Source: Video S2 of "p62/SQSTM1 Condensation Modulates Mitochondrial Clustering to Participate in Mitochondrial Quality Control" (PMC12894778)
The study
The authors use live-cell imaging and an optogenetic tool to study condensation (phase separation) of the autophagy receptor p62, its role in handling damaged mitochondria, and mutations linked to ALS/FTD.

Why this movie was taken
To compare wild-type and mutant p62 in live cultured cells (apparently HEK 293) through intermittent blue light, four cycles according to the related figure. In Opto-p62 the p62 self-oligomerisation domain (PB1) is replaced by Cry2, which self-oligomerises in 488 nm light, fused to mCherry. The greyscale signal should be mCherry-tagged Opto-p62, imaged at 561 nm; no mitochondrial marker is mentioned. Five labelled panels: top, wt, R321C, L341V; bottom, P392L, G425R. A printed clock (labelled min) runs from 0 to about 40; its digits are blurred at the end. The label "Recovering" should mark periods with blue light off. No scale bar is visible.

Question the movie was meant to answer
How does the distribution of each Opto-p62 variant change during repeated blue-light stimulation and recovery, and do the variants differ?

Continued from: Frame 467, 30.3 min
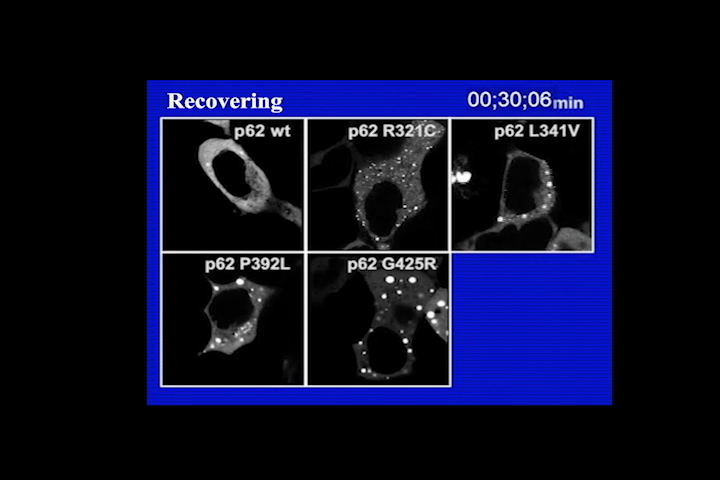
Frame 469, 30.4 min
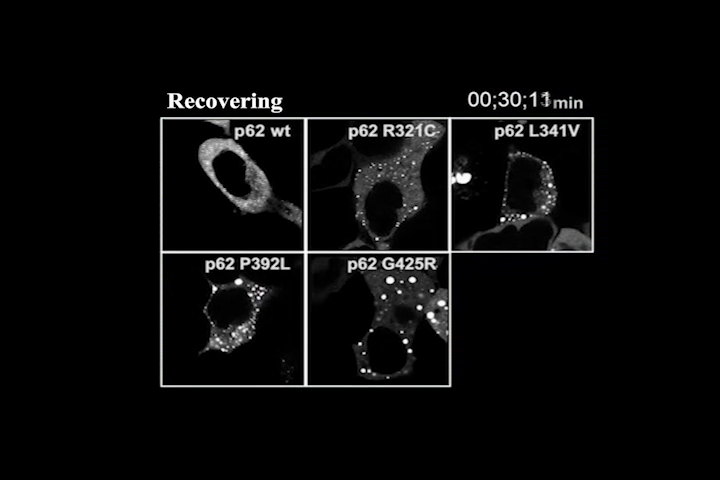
P392L and L341V cells now condense Opto-p62 for a fourth time, over about 10 s by the printed clock, as the light indicator goes dark. P392L responds most sharply: puncta crowd below and to the upper right of its nucleus, the cytoplasm between them darkens by about a quarter, and its faint neighbour becomes punctate too. L341V's puncta sharpen along its whole periphery, with several small ones between two older droplets. Wild-type looks faintly grainy, but this is largely neighbouring video frames blended together, and its cytoplasm has hardly dimmed, so it is at most beginning.

Three earlier cycles have therefore not visibly exhausted the capacity of the two mutants to assemble. The order, R321C before L341V and P392L, repeats cycle three, which fits a stable panel offset as well as real kinetics. R321C keeps its brighter puncta while some of the finest fade. G425R still shows no full burst, as at this stage of cycles two and three.

L341V's corner neighbour stays smooth, with its mobile bright spot now at the frame edge.

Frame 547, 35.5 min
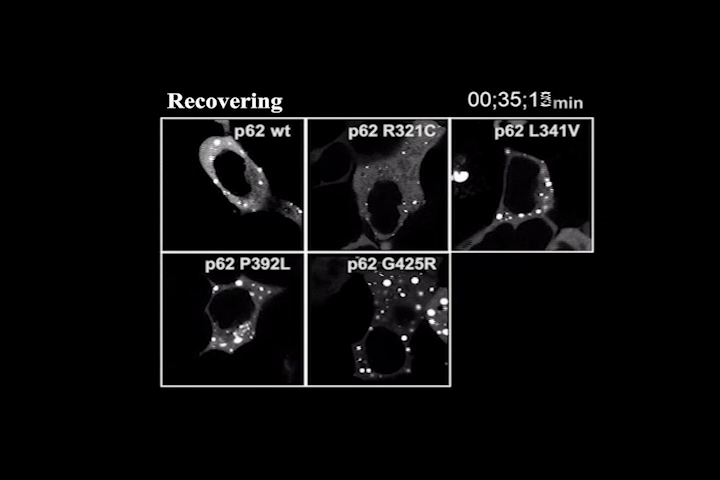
Wild-type and G425R cells complete their fourth condensation by about 30.5 min, just after the label has changed to recovery, and then all variants coarsen or release Opto-p62. G425R's burst has now trailed P392L's by about 8 s in cycles two, three and four, which fits a stable panel offset better than a defect in assembly.

Wild-type coarsens quickly: the crowded puncta at its upper pole give way within about a minute to a few larger bodies, one irregular at 32.1 min and rounder by 32.9 min. This suggests liquid-like fusion in wild-type too. Over the next minutes its smaller puncta fade and the cytoplasm brightens, as release takes over. Several droplets remain, but they did so at this stage of cycle three and later cleared.

R321C loses most puncta with little growth, again consistent with small clusters dissolving before they can merge. L341V's fine puncta vanish along one flank, and P392L's cluster beside the nucleus resolves into fewer droplets, while its faint neighbour becomes smooth again. In G425R, fine puncta thin out while large droplets persist.

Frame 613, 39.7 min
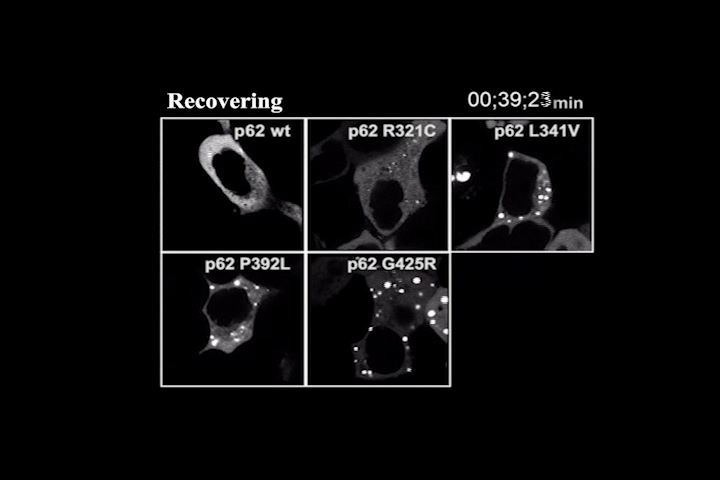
Wild-type Opto-p62 completes its fourth reset: its smaller puncta vanish first, the larger droplets at its upper pole shrink and fade by about 39 min, and the cytoplasm becomes bright and nearly even, with small dark gaps again visible. Near-complete clearance in three of four cycles makes the leftover droplets of cycle two look like the exception, and fits Cry2 reverting and protein escaping better than degradation. R321C also returns to sparse, flickering specks.

P392L releases protein too: puncta below its nucleus fade as the cytoplasm brightens, though several droplets remain, while its faint neighbour stays clear. L341V keeps large droplets, and the one at its upper corner grows or comes into focus by about 37 min. G425R loses small puncta while large droplets persist; two near its lower edge draw together but have not clearly fused.

The mutants' greater persistence has now recurred at every late recovery, although wild-type also kept a few droplets in cycle two. Because G425R impairs ubiquitin binding (PMC4990988), stronger ubiquitin crosslinking is an unlikely cause there; slower exchange or higher expression remain possible. Without a mitochondrial marker, consequences for mitophagy cannot be judged.

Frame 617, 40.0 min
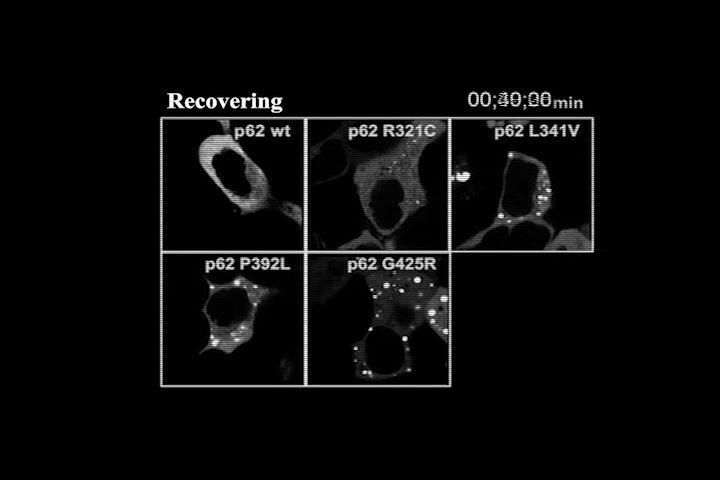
The variants end the movie where the fourth recovery left them, with no clear redistribution of Opto-p62 over the last 18 s or so. The overall dimming and striping come from blended video lines, so they are not evidence of further dissolution. Wild-type and R321C stay mostly dispersed, while L341V, P392L and G425R keep their large droplets. The paired droplets at G425R's lower edge remain distinguishable, so fusion there is still unproven.

G425R began with only one or two puncta and now holds many large droplets, so most of that store probably built up through light-driven assembly and coarsening; its condensed share at the end of recovery grew from about 11% in cycle one to 19% in cycle four. P392L had the most puncta at the start, but they were small and held under 1% of its signal against about 4% now, so most of its store also followed stimulation, and it did not grow from cycle to cycle.

All five variants can condense repeatedly; separating slower release from higher expression would need more cells matched for protein level.

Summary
P62 gathers ubiquitinated cargo for autophagy by condensing through many weak contacts. In Opto-p62, Cry2 replaces PB1, so blue light controls the linking of molecules. At 0 min all five variants were mostly dispersed in the cytoplasm. By 0.5 min four had formed dense puncta; R321C formed fewer, smaller ones. In darkness small puncta vanished first, while droplets coarsened, partly by apparent fusion in G425R (about 17–19 min). The cytoplasm often brightened as puncta faded, which points to release rather than degradation and fits Cry2 reverting. Wild-type was nearly dispersed by 9.2, 29.5 and 39.7 min but kept a few droplets at 19.4 min. R321C returned to specks each time. L341V, P392L and G425R carried large droplets through every recovery; G425R's condensed share grew from about 11% at 9.2 min to 19% at 39.7 min. Further bursts came around 10–11, 20–21 and 30–31 min, so four rounds did not visibly exhaust assembly. In cycles two to four the strong bursts came in nearly the same order, with L341V and P392L about 8 s before wild-type and G425R, and R321C's first clusters earliest. Such regular spacing probably reflects fixed timing offsets between panels, since R321C was slowest in cycle one.

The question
Partly answered. Every variant moves from dispersed protein into puncta after light, and four times over, so none of these mutations abolishes light-driven condensation. Cry2 alone does not explain it: in the paper's control movie (Video S1), Cry2-mCherry without p62 stays dispersed through light, while Opto-p62 condenses. The variants differ most in recovery: wild-type and R321C largely disperse (9.2, 29.7 and 40.0 min), with wild-type incomplete at 19.6 min, whereas L341V, P392L and G425R keep droplets in all these frames. R321C's clusters stay small, become numerous in cycles three and four, and dim its cytoplasm by only about 8%, against roughly 30–40% in wild-type. The movie cannot credit these differences to the mutations: there is essentially one main cell per variant, expression is unmatched and display scaling is unknown. A faint P392L neighbour cleared its puncta by 29.5 min while the bright P392L cell did not, so protein level may matter, and the wild-type Opto-p62 cell in Video S1 still held some puncta after about ten minutes. Without a mitochondrial marker, it says nothing about mitochondrial quality control.

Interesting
1. L341V's neighbouring cells stay smooth while the main cell condenses. The corner neighbour starts about as bright as the main cell's cytoplasm, yet a P392L cell only about a third as bright as its partner does respond. A simple concentration threshold therefore fits poorly, although display scaling may differ between panels; uneven light delivery is a good candidate. The difference is clear; its cause is not. Test: measure mCherry per cell against response under uniform, calibrated illumination.

2. G425R droplets touch, elongate and round up over minutes, and by 29.7 min the cell has fewer, often larger droplets than at 9.2 min. Liquid-like but viscous material is fairly likely, though overlap in depth could mimic fusion. Test: fast three-dimensional imaging of fusion, plus photobleaching recovery in each variant.

3. Large droplets outlast small ones, yet fresh puncta form around them. Size could slow loss, or old droplets could mature and exchange poorly, while local assembly outpaces diffusion to them. The pattern is well supported, the mechanism uncertain. Test: track size-matched droplets through longer darkness in expression-matched cells, and photoconvert old droplets to follow exchange.

